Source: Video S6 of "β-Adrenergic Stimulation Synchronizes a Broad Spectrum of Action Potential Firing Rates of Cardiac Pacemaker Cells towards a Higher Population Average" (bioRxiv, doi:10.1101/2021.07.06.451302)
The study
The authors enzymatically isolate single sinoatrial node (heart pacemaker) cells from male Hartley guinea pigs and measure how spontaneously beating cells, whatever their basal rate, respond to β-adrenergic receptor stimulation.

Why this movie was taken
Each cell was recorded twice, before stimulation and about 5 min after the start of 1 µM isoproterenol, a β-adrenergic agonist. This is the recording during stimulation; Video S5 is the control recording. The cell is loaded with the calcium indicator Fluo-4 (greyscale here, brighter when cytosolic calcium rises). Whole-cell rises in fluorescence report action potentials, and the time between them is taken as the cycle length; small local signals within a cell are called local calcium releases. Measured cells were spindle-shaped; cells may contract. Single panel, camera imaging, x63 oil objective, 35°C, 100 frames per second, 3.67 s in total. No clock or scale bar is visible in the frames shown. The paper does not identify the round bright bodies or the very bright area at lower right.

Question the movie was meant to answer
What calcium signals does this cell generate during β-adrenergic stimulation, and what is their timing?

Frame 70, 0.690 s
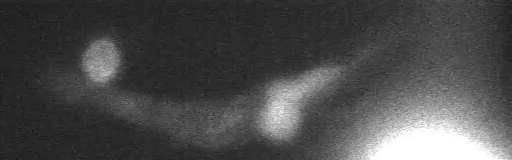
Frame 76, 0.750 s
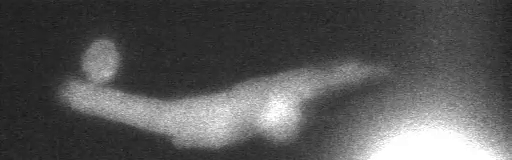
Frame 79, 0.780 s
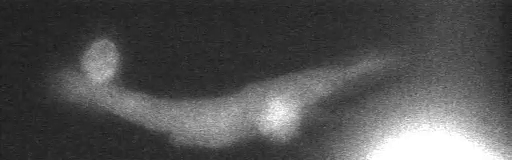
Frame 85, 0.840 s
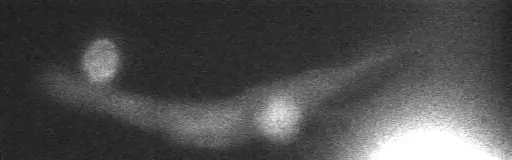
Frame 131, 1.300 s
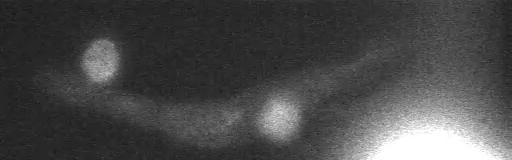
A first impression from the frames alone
Local releases recur about every 0.45 s and the cell fires on every second one, a possible 2:1 relation between calcium release and beating. Seen: the clear release onsets in my notes are about 0.65 (arm slightly earlier, 0.61), 1.10, 1.54, 1.95, 2.47, 2.92, 3.06 and 3.64 s. From 0.65 to 2.92 s the gaps are about 0.45, 0.44, 0.41, 0.52 and 0.45 s. Releases that lead to a beat (0.65, 1.54, 2.47) alternate with releases that fail (1.10, 1.95, 2.92), and both long cycles (0.91 s) are about twice this gap, although the releasing site changes. The pattern breaks only at 3.06 s, where an early wave is followed by the short 0.66 s cycle. Inference: the sarcoplasmic reticulum may keep its own period while the membrane responds to every second release, so the slow rate could come from failed coupling rather than a slow store. Alternative: each beat simply resets recovery, and the spacing is coincidental in a few cycles.

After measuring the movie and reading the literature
Failed calcium releases between beats; 2:1 rhythm unsupported
In one pacemaker cell slowed by an adrenaline-like drug, local calcium releases often fade without a beat, but the apparent rule that every second release works rests on a selected list and breaks within the same movie.

The main limit comes first: there is no voltage record and only three completed cycles in one cell, so no mechanism can be tested directly.

This pacemaker cell beats about every 0.29 s in its control movie and, under isoproterenol, at intervals of 0.91, 0.91 and 0.66 s. Between slow beats, calcium rises locally in the arm, middle or process base. The first reader saw releases about every 0.45 s, with every second one producing a beat.

All eight listed releases are detected. The faint one at 1.10 s is a compact spot, but far weaker than the other two failures, and one of two settings of a second detector loses it. Without it the first long cycle contains no failed release.

The six releases from 0.65 to 2.92 s are evenly spaced, and random placement matches this in only 1-2% of draws. That favours the first reader. But those six were selected. The listed release at 3.06 s, 0.14 s after the previous one, breaks the series; alternation holds in 2 of 3 cycles, and the eight together fit a constant period no better than chance (P 0.48). No single site keeps the rhythm. A 2:1 clock is therefore not supported, though three cycles cannot exclude it.

What is seen instead is that the first listed release follows each of 4 beats by 0.30-0.43 s, while the 3 releases leading into later beats start at 0.81, 0.82 and 0.52 s. A store reset by each beat would explain this, and would place a failure near mid-cycle when the cycle lasts 0.9 s. The support is modest: chance gives latencies this close in 4-6% of draws, and counting weaker candidates spreads them to 0.68 s. Reset is an inference.

Other movies help little. S5 shows no local release in its usable frames. S1 and S2 each give one isolated mid-cycle event without a skipped beat, neither obvious by eye. S4 was unusable. In S7 the whole-cell bump falls at about 60% of the cycle.

The source plots this cell's trace with a bump matching the 2.92 s release, and the plot seems to end before the short cycle. It reports a lengthened mean release period in slowed cells. Failed ignition after poor release growth is already described in guinea-pig cells under cAMP stimulation and under adenosine. What is left is one more example, in a cell slowed by isoproterenol.

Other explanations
1. Autonomous store with 2:1 capture of the membrane (about 6%). For: six selected releases, CV 0.08, chance 0.8-1.7%. Against: 1 of 3 cycles breaks it; all eight P 0.48; no site rhythm; depends on the weak frame 111.
2. Coincidence and selection, with no reset by beats (about 32%). For: few events, reset test only P 0.04-0.06, wider spread with weak candidates. Against: similar early latencies in long and short cycles.
3. Imaging artefact (about 2%). Against: no repeated frames, steady bead, spots absent from two null windows. Frames 1-20 are over-bright and were excluded.
4. Incomplete isoproterenol response: untestable with one recording.

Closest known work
NEAREST: PMC8063038 (passages opened): isolated guinea-pig SAN cells under cAMP stimulation, with voltage; missed ignitions preceded by failed escalation of the LCR ensemble. Differs: initially dormant cells being awakened.
PMC9730041 (passages opened): adenosine slows SAN cells; insufficient LCR growth gives a 'failed AP attempt' (Fig. 7D). Differs: adenosine.
PMC3695077 (passages opened): rabbit; about half of LCRs are early, smaller and briefer, some ending before the nadir; late ones merge into the transient.
PMC5612473 (passages opened): guinea-pig LCR period tracks cycle length.
PMC8391682 (passages opened): published source paper, same LCR conclusions.
PMC6402562: could not be opened.
LEFT AS NEW: only that such failures are visible in one cell that was firing before and slowed under isoproterenol.

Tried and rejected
First flexible baseline fit gave many negative excursions before beats, replaced in a check. Whole-cell upstrokes swamped that detector in fast movies. The local second-difference test also failed beside upstrokes, so it was rerun with wider margins; its negatives in S6 are the expected side lobes around real events and beats. S4 remains unusable. S3 and S8 not opened (five-movie limit). My earlier 80% for store reset was lowered after its chance test gave only P 0.04-0.06 and weak candidates widened the latencies. Repeated frames and bead motion checked.

